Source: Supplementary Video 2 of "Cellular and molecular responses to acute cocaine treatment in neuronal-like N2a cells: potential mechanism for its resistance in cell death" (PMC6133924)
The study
The authors grow mouse Neuro-2a (N2a) cells as a monolayer for 4–5 days so that they differentiate spontaneously and put out neurites, expose them to cocaine, usually for 1 h, and examine morphology, viability, membrane currents, mitochondria, metabolism and antioxidants.

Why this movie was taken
To watch live N2a cells during treatment with 3 mM cocaine; a companion movie shows rat C6 astroglia-like cells for comparison. It is a single panel, filmed through an inverted phase contrast Olympus IX-70 microscope with a video camera in place of one eyepiece, at a stated 14 frames per second. No fluorescent marker is described, so the green colour should not be read as a reporter; lighting is uneven, darker at left and brighter at right. The text mentions filming for up to 5 min. No clock or scale bar is visible in the two frames seen; the objective and the moment of cocaine addition are not stated. Many file frames are repeats.

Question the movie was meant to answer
How, if at all, do the shape, position and arrangement of N2a cells change during the first minutes of cocaine treatment?

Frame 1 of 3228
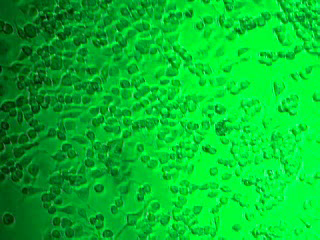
Neuro-2a cells are mouse neuroblastoma cells that still divide but can partly differentiate into neuron-like cells. Actin and focal adhesions hold each cell flat on the dish, microtubules support its neurites, and ion pumps and channels set its voltage and volume. Left as a monolayer for days, some cells spread and extend processes while others stay round and weakly attached. This culture shows that mixture: broad, tapered cells lie flat with long processes, while many compact, round cells sit among or on top of them, in rows and grape-like clusters, with bare substrate between groups. Contrast comes from thickness and refractive index, so rounded cells stand out and thin sheets look faint.

Cocaine blocks monoamine transporters at submicromolar to low micromolar doses and voltage-gated sodium channels at higher ones. At 3 mM it could also disturb membranes, mitochondria and volume control, so the test is whether cells swell, shrink, round up, retract neurites or detach within minutes.

Most cell outlines look intact, without obvious widespread lysis. The round cells cannot be taken as drug damage, since N2a cultures normally contain them and dividing cells also round up. The time of cocaine addition is unknown, so this is a starting reference, not necessarily an untreated baseline.

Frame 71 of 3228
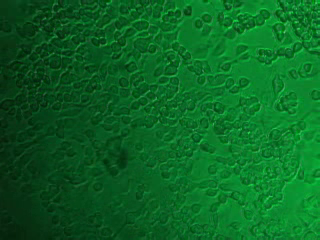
The Neuro-2a cells hold their shape and attachment here; what changes is the light and the position of the whole layer, not the culture itself. The same pairs, rows and grape-like clusters keep their neighbours, and the larger cells keep their long outlines. From about 3 s the dense and open areas slide together, about a tenth of a round-cell diameter, and then one abrupt step dims the whole field, flattens contrast and coincides with a further small jump. Cells cannot crawl in unison or all change thickness that fast, so the fading of round cells in the darkest area is not evidence of swelling, lysis or detachment. Someone touching the dish or stage, or bringing something into the light path, fits better than a lamp change alone; drug addition is only a guess.

The dimmer light removes glare, and some gaps I called bare substrate turn out to hold thin, spread cells and fine processes. Focal adhesions and cortical actin are probably still holding the layer in place, as neither collective rounding nor clear neurite retraction has begun. Later frames should be compared with this one, under its lighting.

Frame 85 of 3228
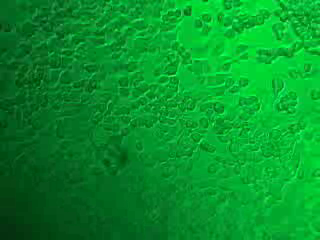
The Neuro-2a cells stay attached and keep their arrangement through this roughly one-second stretch (at 14 frames per second). The spindle-shaped cell still lies beside its grape-like cluster, and the row of round cells in the open area keeps its place, so neither detachment nor collective retraction has begun. The fading of thin processes and single-cell borders is not neurite loss or lysis, because it accompanies a rapid brightening and blocky compression.

The brightening shifts unevenly across the culture while the cells stay put, which fits something disturbing the light path, such as a moving meniscus or a pipette. That makes fluid addition somewhat more plausible, but a lamp adjustment remains possible and cocaine's arrival is not shown.

If the drug has arrived, sodium-channel block could start within seconds without changing shape. Visible swelling or actomyosin-driven rounding would usually take longer. My plan to compare later frames under frame 71's lighting no longer works; cell positions and contacts are safer guides.

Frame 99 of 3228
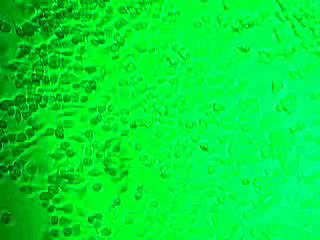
The Neuro-2a layer stays attached through this one-second interval, but loose material beside it is swept off. A dark clump next to the open-area cells, about twice a round cell's width, and a compact dark body near the trio are both still there as the interval starts; a second later, under the first light surge, both are gone, while cells touching their sites remain. Loss of two poorly held bodies within the same second fits a brisk movement of medium better than cell death, which would leave remains in place. They could have been dying or loosely attached cells, or debris.

The attached cells resist the same disturbance. The spindle-shaped cell, its neighbouring grape-like cluster and the row in the open area persist as faint traces, and their fading is optical. In the formerly dark part, the light reveals a dense population of round cells packed side by side, some along long, taut processes. They did not just round up, since actomyosin contraction needs tens of seconds to minutes; cadherin- or NCAM-type adhesion probably holds them together, though this movie cannot identify the molecules.

Moving medium makes fluid addition more plausible, without showing that it carried cocaine. No shape response is visible.

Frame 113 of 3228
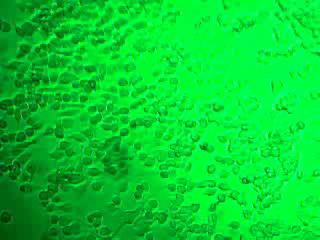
The Neuro-2a cells come through the light surge in place, so what looked like loss in the washed-out region was not detachment or lysis. As the glare recedes over about a second, round cells, short rows and clusters reappear at the sites of their faint traces. Cells cannot round up or settle together that fast, so they were there throughout. In the formerly dark part, the pairs, the rows along taut processes and the isolated round cell keep their spacing and approximate size, with no obvious swelling or shrinkage. Their adhesions and volume control therefore seem to be holding, though subtle changes would be lost in the blocky image.

One possible exception is a small dark body in the still-glaring open area, which seems to shift slightly and then vanishes while its neighbours stay put. It may be a loose cell or debris carried by moving medium, but compression could mimic this. It would fit fluid disturbance, without showing that cocaine has arrived.

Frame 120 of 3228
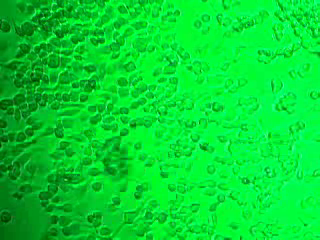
The Neuro-2a cells still show no shape response over this half second; the culture is simply becoming readable again. In the open area, a trio of separate round cells, the grape-like cluster and a crowded group at the far edge regain crisp, closed outlines where they had been faint or incomplete. This supports intact cells throughout, because lysed cells could not recover their borders and new cells could not settle and attach so quickly.

In the dense region, rounded cells remain shoulder to shoulder, and the pairs and single cells below them keep their spacing and approximate size. Cell-cell adhesion probably holds these groups together, and many may be daughters that stayed beside each other after division. The darker patch among them is not a patch of dying cells: its straight, blocky edges point to compression lagging behind the light change.

Cocaine's arrival remains unproven, but these clearer outlines give a better reference for later swelling, shrinkage or detachment.

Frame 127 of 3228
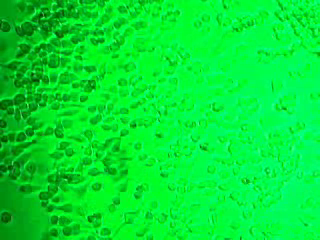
The Neuro-2a cells again hold their positions over this half second, and the clearing image shows that the formerly dark region contains neuron-like cells as well as round ones. A teardrop-shaped cell tapers into a thin process leading into a group of angular, spread cells, where the dark patch had been. Neurites extend over minutes to hours, so this process was already there, probably supported by microtubules and still under tension. The patch resolving into bordered cells supports my reading that it was not dying tissue.

The light is brightening again, so the open-area outlines I called restored have partly faded; that recovery was temporary. The trio and grape-like cluster remain faintly in place, which argues against lysis.

One small dark body beside an elongated cell at the edge of the dense region disappears while that cell stays. It could be a loose cell or debris carried off, but compression could also erase it. No shape response to cocaine is visible.

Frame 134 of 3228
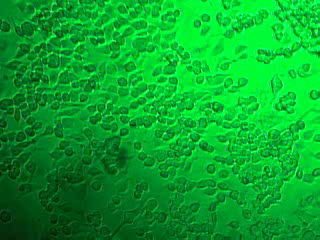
The Neuro-2a cells have come through the light surge still attached and with intact-looking borders, and the culture shows no collective shape response to cocaine. The light drops within about a third of a second, and closed, haloed outlines return almost everywhere at once. The trio, the grape-like cluster and the spindle-shaped cell beside it sit where they were, and the teardrop cell keeps its process. Such contrast requires thick cells that still hold their cytoplasm; lysed cells would look pale and flat.

The recovered view also shows a large crowded colony in the formerly washed-out region, with thin, spread cells between groups. These cells could not have gathered in half a second. Neuro-2a cells commonly pile up as they divide, probably held by cell-cell adhesion. If fluid was added, its flow was too gentle to dislodge these groups.

A borderless smudge remains beside the angular cells, probably a compression remnant or something out of focus. This is now the best reference for slower swelling, shrinkage or neurite retraction.

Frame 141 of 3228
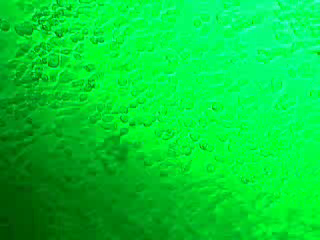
The Neuro-2a cells show no shape response over this half second; a second light surge hides most of them rather than removing them. The open area washes out within about a fifth of a second. A membrane can rupture that fast in one cell, but hundreds would not lyse together, and drug diffusing through the medium would reach them unevenly over seconds or longer. Faint traces of the trio, the spindle-shaped cell and its grape-like cluster remain at their old sites, so these cells still appear attached.

The best evidence comes from the crowded far edge, where glare is weaker: a large rounded cell and its neighbours keep closed borders, spacing and approximate size. Any swelling there is too small to see, as expected when water must cross the membrane. The blurred darker region cannot be judged.

My frame 134 note implied the disturbance was over, but it has recurred. Repeated surges fit someone working above the dish or adjusting the lamp; cocaine's arrival remains unproven.

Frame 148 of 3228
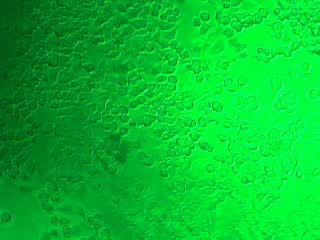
The Neuro-2a cells come through the second light surge attached and in the same arrangement, still with no visible shape response to cocaine. The light falls within a single frame, about 0.07 s, and closed outlines return across the crowded middle of the culture, far too fast for cells to regain volume, round up or gather. The large rounded cell I used as a reference keeps its site, approximate size and neighbouring processes. The other large cell at the far edge fades only because it is now in deep shade.

Around that reference cell, long, thin borders and processes now link spread cells into a nearly continuous sheet, with rounded cells along its margin. Microtubules and substrate adhesions probably keep these processes extended; none has visibly beaded or retracted. The smudge beside the angular cells has outlasted several light changes, so compression alone now seems less likely; something out of focus fits better. Whether cocaine has arrived is still unknown.

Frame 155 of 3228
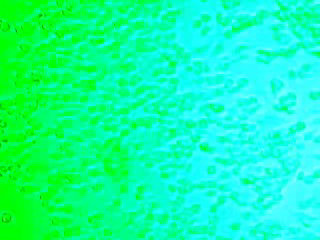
The Neuro-2a cells stay attached through a third light surge, with no shape response to cocaine that can be made out over this half second. The sheet of spread cells and thin processes disappears within one frame, about 0.07 s. Neurites cannot retract that fast, since actomyosin must pull them in and microtubules must shorten or bend. The hue shift is probably camera saturation, not a change in cell or medium chemistry.

At the formerly shaded edge, the surge briefly reveals round cells with closed borders, including the large one I had said was only hidden by shade, which supports that reading. My reference cell also keeps its site and approximate size. Their outlines then break into fragments, but compression is the likelier cause than blebbing or apoptotic fragmentation, which takes minutes or longer. The isolated round cell near the bare area stays put, and the trio, spindle-shaped cell and grape-like cluster persist as coarse traces. Adhesion seems intact; swelling and neurite condition cannot be judged here.

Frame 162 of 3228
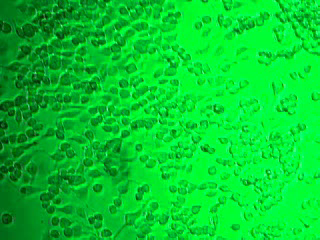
The Neuro-2a cells come out of the third light surge still attached, with no shape response to cocaine. Within half a second, closed outlines return across the dense region where borders had broken into fragments, which supports compression over blebbing: a blebbing cell could not restore a smooth contour that fast. The whole layer slides together over the same half second by about a sixth of a round-cell diameter, with the dense and open areas moving alike. That is a dish or stage settling, not crawling, so the isolated cell by the bare area, the trio and the grape-like cluster keep their spacing and approximate sizes. The adhesions ride out the handling.

Neurite condition can be judged again. Between the rows of round cells, thin, elongated cells and taut processes remain stretched roughly parallel, with no obvious beading or retraction. Their microtubules and adhesions are probably still bearing tension.

Only about 11 s have passed since the first frame at the stated rate, and the drug's arrival is unconfirmed. This stability therefore rules out an immediate collapse within this stretch, not a slower response through volume control, mitochondria or actomyosin.

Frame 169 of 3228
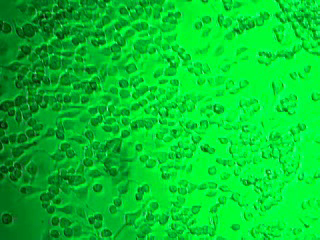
The Neuro-2a cells do not visibly change over this half second, and for once the light is nearly steady too. Round cells, the trio, the spindle-shaped cell and its grape-like cluster keep their sites, contacts and approximate sizes, while taut processes in the dense region stay extended. That the cells look constant when the light is constant supports reading the earlier fading and reappearance as optical.

The one mover is a small dark body among the dense cells, which creeps about a tenth of a cell diameter. The round cells beside it, even those that seem least spread, do not rock or drift, so the medium is probably still moving gently while their adhesions hold. The caveat is that repeated or heavily compressed frames can make a culture look stiller than it is.

Half a second is also too short to expect visible swelling, actomyosin-driven rounding or neurite retraction. Sodium-channel block could already be present without showing here, so this stillness cannot tell us whether cocaine has arrived.

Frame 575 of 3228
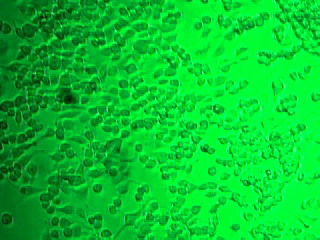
The attached Neuro-2a cells hold their shape and contacts through about 29 s, long enough for strong osmotic swelling to begin showing, yet the isolated round cell's diameter stays the same to within about 5%. The grape-like cluster and the taut processes in the dense region also keep their places, so volume control and adhesion appear to be holding.

What moves is above them. A small dark body slides about half a cell diameter among the dense cells and fades from about 16 s. At about 19 s a large, blurred body enters, crosses the dense region at nearly two cell diameters per second and leaves within 9 s. A smaller one enters at about 25 s, starting at roughly one cell diameter per second and slowing to about half that while it sharpens, as expected for something sinking toward the cells as the flow near them weakens. The cells beneath reappear unchanged, so these are not patches of dying cells. They are probably debris or loose cell clumps; whether they came off this layer is not shown. This is faster flow than I inferred at frame 169, but still too gentle to dislodge the layer. Fluid addition or convection could drive it, so cocaine's arrival is still unproven.

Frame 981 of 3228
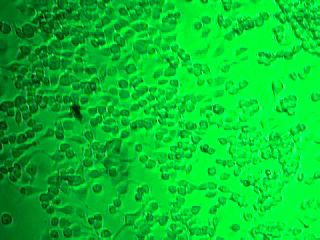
The Neuro-2a layer shows no visible shape response over another 29 s, about 70 s into the film at the stated rate. Round cells around the bare patch, the grape-like cluster and the taut processes keep their sites, contacts and approximate sizes. Volume control and adhesion therefore seem to be holding, although slight swelling would be missed at this resolution.

The one mover is the dark body above the dense region. It drifts about two cell diameters in the first 10–14 s, sharpens into an irregular, opaque particle, then stays put, so it has probably sunk onto the layer. The row of cells it had been covering reappears with closed borders. Its opacity fits debris better than the loose cell clump I allowed for at frame 575, since living cells transmit light. Its stopping suggests that flow near the cells is weak or that the particle stuck to them. Neither its settling nor the cells' stability shows whether cocaine has arrived.

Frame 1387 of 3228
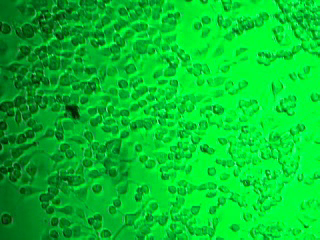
The Neuro-2a layer still shows no visible shape response after another 29 s, about 99 s into the film at the stated rate. Beside the particle, round cells keep their borders and contacts. The tapered cell below them keeps its point, and the grape-like cluster and taut processes elsewhere are unchanged.

This stability need not mean the drug is absent. If given as the hydrochloride salt, 3 mM cocaine would add only about 6 mOsm to roughly 300, too little to shrink cells visibly. Swelling would more likely require failing ion pumps or falling ATP, which usually takes minutes, so sodium channels could already be blocked in cells that look normal.

The opaque particle turns by about 10-15 degrees and changes outline, shifting less than half a cell diameter, then holds still from about 94 s. My frame 981 suggestion that it had settled or stuck was too firm for most of this stretch: it was probably loosely tethered or hovering in weak flow. Neighbouring cells are not dragged along, so their adhesions seem to be holding.

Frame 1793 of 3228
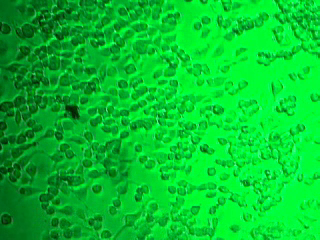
The Neuro-2a cells show no visible shape response over another 29 s, about 128 s into the film at the stated rate. The isolated round cell, its neighbouring pairs and the tapered cells below the particle keep their contacts and sizes, and long processes stay extended. In related neuroblastoma cells, lysophosphatidic acid activates RhoA and actomyosin, beginning rounding and neurite retraction within a minute or so. If cocaine is present, it is probably not triggering a contraction that strong. A slower loss of ATP or volume control remains possible.

One angular cell beside a long process looks less square-cornered by the end, but this is probably a compression refresh, since its process and neighbours stay put.

The opaque particle now neither turns nor drifts, so my frame 1387 idea of hovering looks less likely than settling. The smudge's straight edges come from compression, but under the earlier dim light it was a rounded, blurred body, so something out of focus probably lies there too. Compression could still hide fine membrane movement and make the layer look stiller than it is.

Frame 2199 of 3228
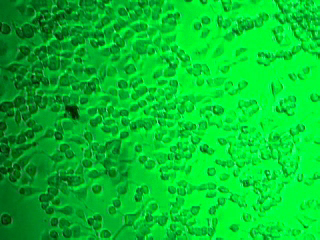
The attached Neuro-2a cells show no visible shape response over another 29 s, about 157 s into the film at the stated rate. The isolated round cell keeps its size and halo, the paired cells below the particle stay in contact, and the tapered cells and long processes neither shorten nor bead. Membrane integrity, volume control and adhesion therefore still seem adequate. Steady shape says little about mitochondria: N2a cells can probably make ATP by glycolysis, so impaired respiration need not stop their ion pumps or alter their outline within minutes.

One body does join the layer. At the outer margin of the dense region, a dark edge comes into view at about 133 s, turns strongly refractile for some 7 s, then darkens into a rounded body roughly the size of a cell and lodges among the cells there. Its change from bright to dark fits a thick object sinking through focus, probably a loose cell or a piece of debris, and its steady progress over more than 20 s rules out a compression flicker. Nearby cells do not round up with it.

The opaque particle stays put, further supporting settling. Cocaine's arrival remains unconfirmed.

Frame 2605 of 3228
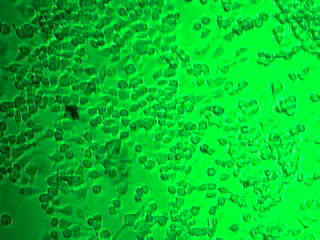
The Neuro-2a layer again shows no visible change in shape or arrangement over 29 s, now about 186 s into the film at the stated rate. The isolated round cell keeps its halo and diameter. The pairs and small clumps around it stay in contact, and the angular cells and long processes beside them keep their outlines. No cell visibly blebs, pales or lifts off, so membranes, volume control and adhesion still appear sufficient.

Such stillness does not separate healthy cells from inhibited ones. Cultured cells of this kind typically crawl micrometres to tens of micrometres per hour, so even an actively migrating cell would hardly move in 29 s. Growth-cone or membrane ruffling could be faster, but would probably be lost at this resolution and compression. The evidence is against abrupt, widespread rounding or lysis so far, while silent effects on channels, mitochondria or motility remain possible, and cocaine's arrival is still unconfirmed.

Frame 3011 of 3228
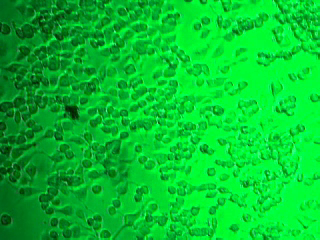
The Neuro-2a layer holds its shape and arrangement for another 29 s, now about 215 s into the film at the stated rate. The cell-free-looking gap beside the opaque particle is a useful tension gauge: if the surrounding cells were contracting or losing their grip, it should widen or its edge should recoil. Instead the round cells along it keep their contacts and scalloped margin, and the curved edge of a spread cell just above stays extended. Actomyosin pull and substrate adhesion therefore still seem balanced, with no collective contraction large enough to see.

The particle's fringe flickers slightly without net movement, so it tells us nothing new about flow.

Even if cocaine was present from the first frame, this stretch covers only about 6% of the study's usual 1 h exposure. Slower shape changes, driven by energy loss or cytoskeletal remodelling, remain untested, as do invisible effects on channels and mitochondria.

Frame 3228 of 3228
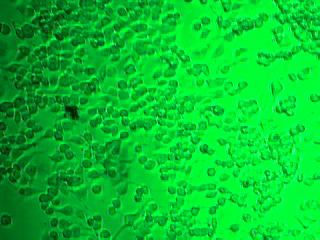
The Neuro-2a layer ends the film as it has been since the light surges: attached and intact-looking, with no visible shape response over the last 15 s or so. The isolated round cell keeps its halo and diameter, the grape-like cluster its contacts and the long processes their length. No pale, spread cell changes its border by more than the compression background, so there is no sign of one cell swelling alone.

Across roughly 3.8 min at the stated rate, loose material moved over the layer, and the layer itself shifted only as a unit, in jumps during the surges and then by a slow drift of about a sixth of a round-cell diameter. Once that shared drift is removed, cell groups keep their positions relative to one another to within a few per cent of a cell diameter. If cocaine was present for most of that time, it did not cause widespread rounding, neurite retraction, detachment or lysis. Membranes, volume control and the balance of adhesion against actomyosin pull therefore probably held. Channel block or mitochondrial inhibition could still be under way, since neither must change shape this soon. Without a visible addition or untreated control, the film cannot separate resistance from late drug arrival or a slower response.

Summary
Neuro-2a cells hold their shape by balancing actomyosin pull against adhesion, while microtubules extend their neurites and ion pumps limit swelling. This culture mixes flat, tapered cells with weakly spread round cells in rows and clusters. At the stated rate, light changes from about 5 to 11 s repeatedly hid and revealed them, but they stayed attached. The whole layer began sliding as a unit at about 3 s, reached nearly half a round-cell diameter by about 10 s, and moved most of the way back by 12 s, fitting a handled dish or stage rather than crawling. Between about 6 and 7 s, two dark bodies were swept off, fitting moving medium. From about 19 to 52 s, loose bodies drifted over the layer, the first crossing it quickly and the second slowing into an opaque particle that stopped, turned slightly until about 94 s, then stayed put. A cell-sized body lodged at the margin at about 133 to 157 s. Through the end at about 230 s, the attached cells showed no clear swelling, collective rounding, neurite retraction or lysis. Channels, mitochondria and metabolism were not visible.

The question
In this film, attached N2a cells show no clear drug-related change in shape, position or arrangement over about 3.8 min. From frame 169 to the end, neighbouring groups keep their relative positions to within a few per cent of a cell diameter, and isolated round cells keep their diameter. Frame 155 cannot show cell condition because glare and compression hide borders. The companion C6 film shows what a response looks like: the C6 layer is already deforming about 57 s in, opens gaps from about 2 min, and leaves nearly a quarter of the field bare by 3.8 min and almost half by its end, if it runs at the same rate. So N2a cells resist, over these minutes, a collapse that C6 cells undergo. This is one film of each, without a vehicle control, scale or marked addition time, so the contrast could partly reflect a different start, density or adhesion. It says nothing about later or invisible injury.

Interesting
First, two dark bodies, one a clump beside the open-area cells and one near the trio, are present until frame 85 and missing from frame 97. They left while the light surged and the layer was being shifted, so medium was probably added or stirred then; that would be a likely moment for cocaine, but it is not shown. They could be loosely held or dying cells, or debris. A visible dye in the added drug and in matched vehicle would test this.

Second, round cells line up along taut processes or spread-cell edges throughout. Differentiated cells may guide or anchor less differentiated ones, or daughters may simply stay together. The pattern is clear, its cause a guess. Lineage tracking, tubulin and adhesion-molecule staining, and cutting processes would help.

Third, C6 cells pull together into dense sheets while N2a cells stay put. In C6 cells, 1 h of 2 to 4 mM cocaine made cell shape irregular and widened the gaps between cells, and 3 mM left 37% viable (PMC4305286). C6 layers may contract through actomyosin or lose adhesion faster, while N2a cells may carry less tension; this is a guess. Vehicle-treated films of both lines, and C6 cells with myosin blocked, would separate contraction from loss of grip.

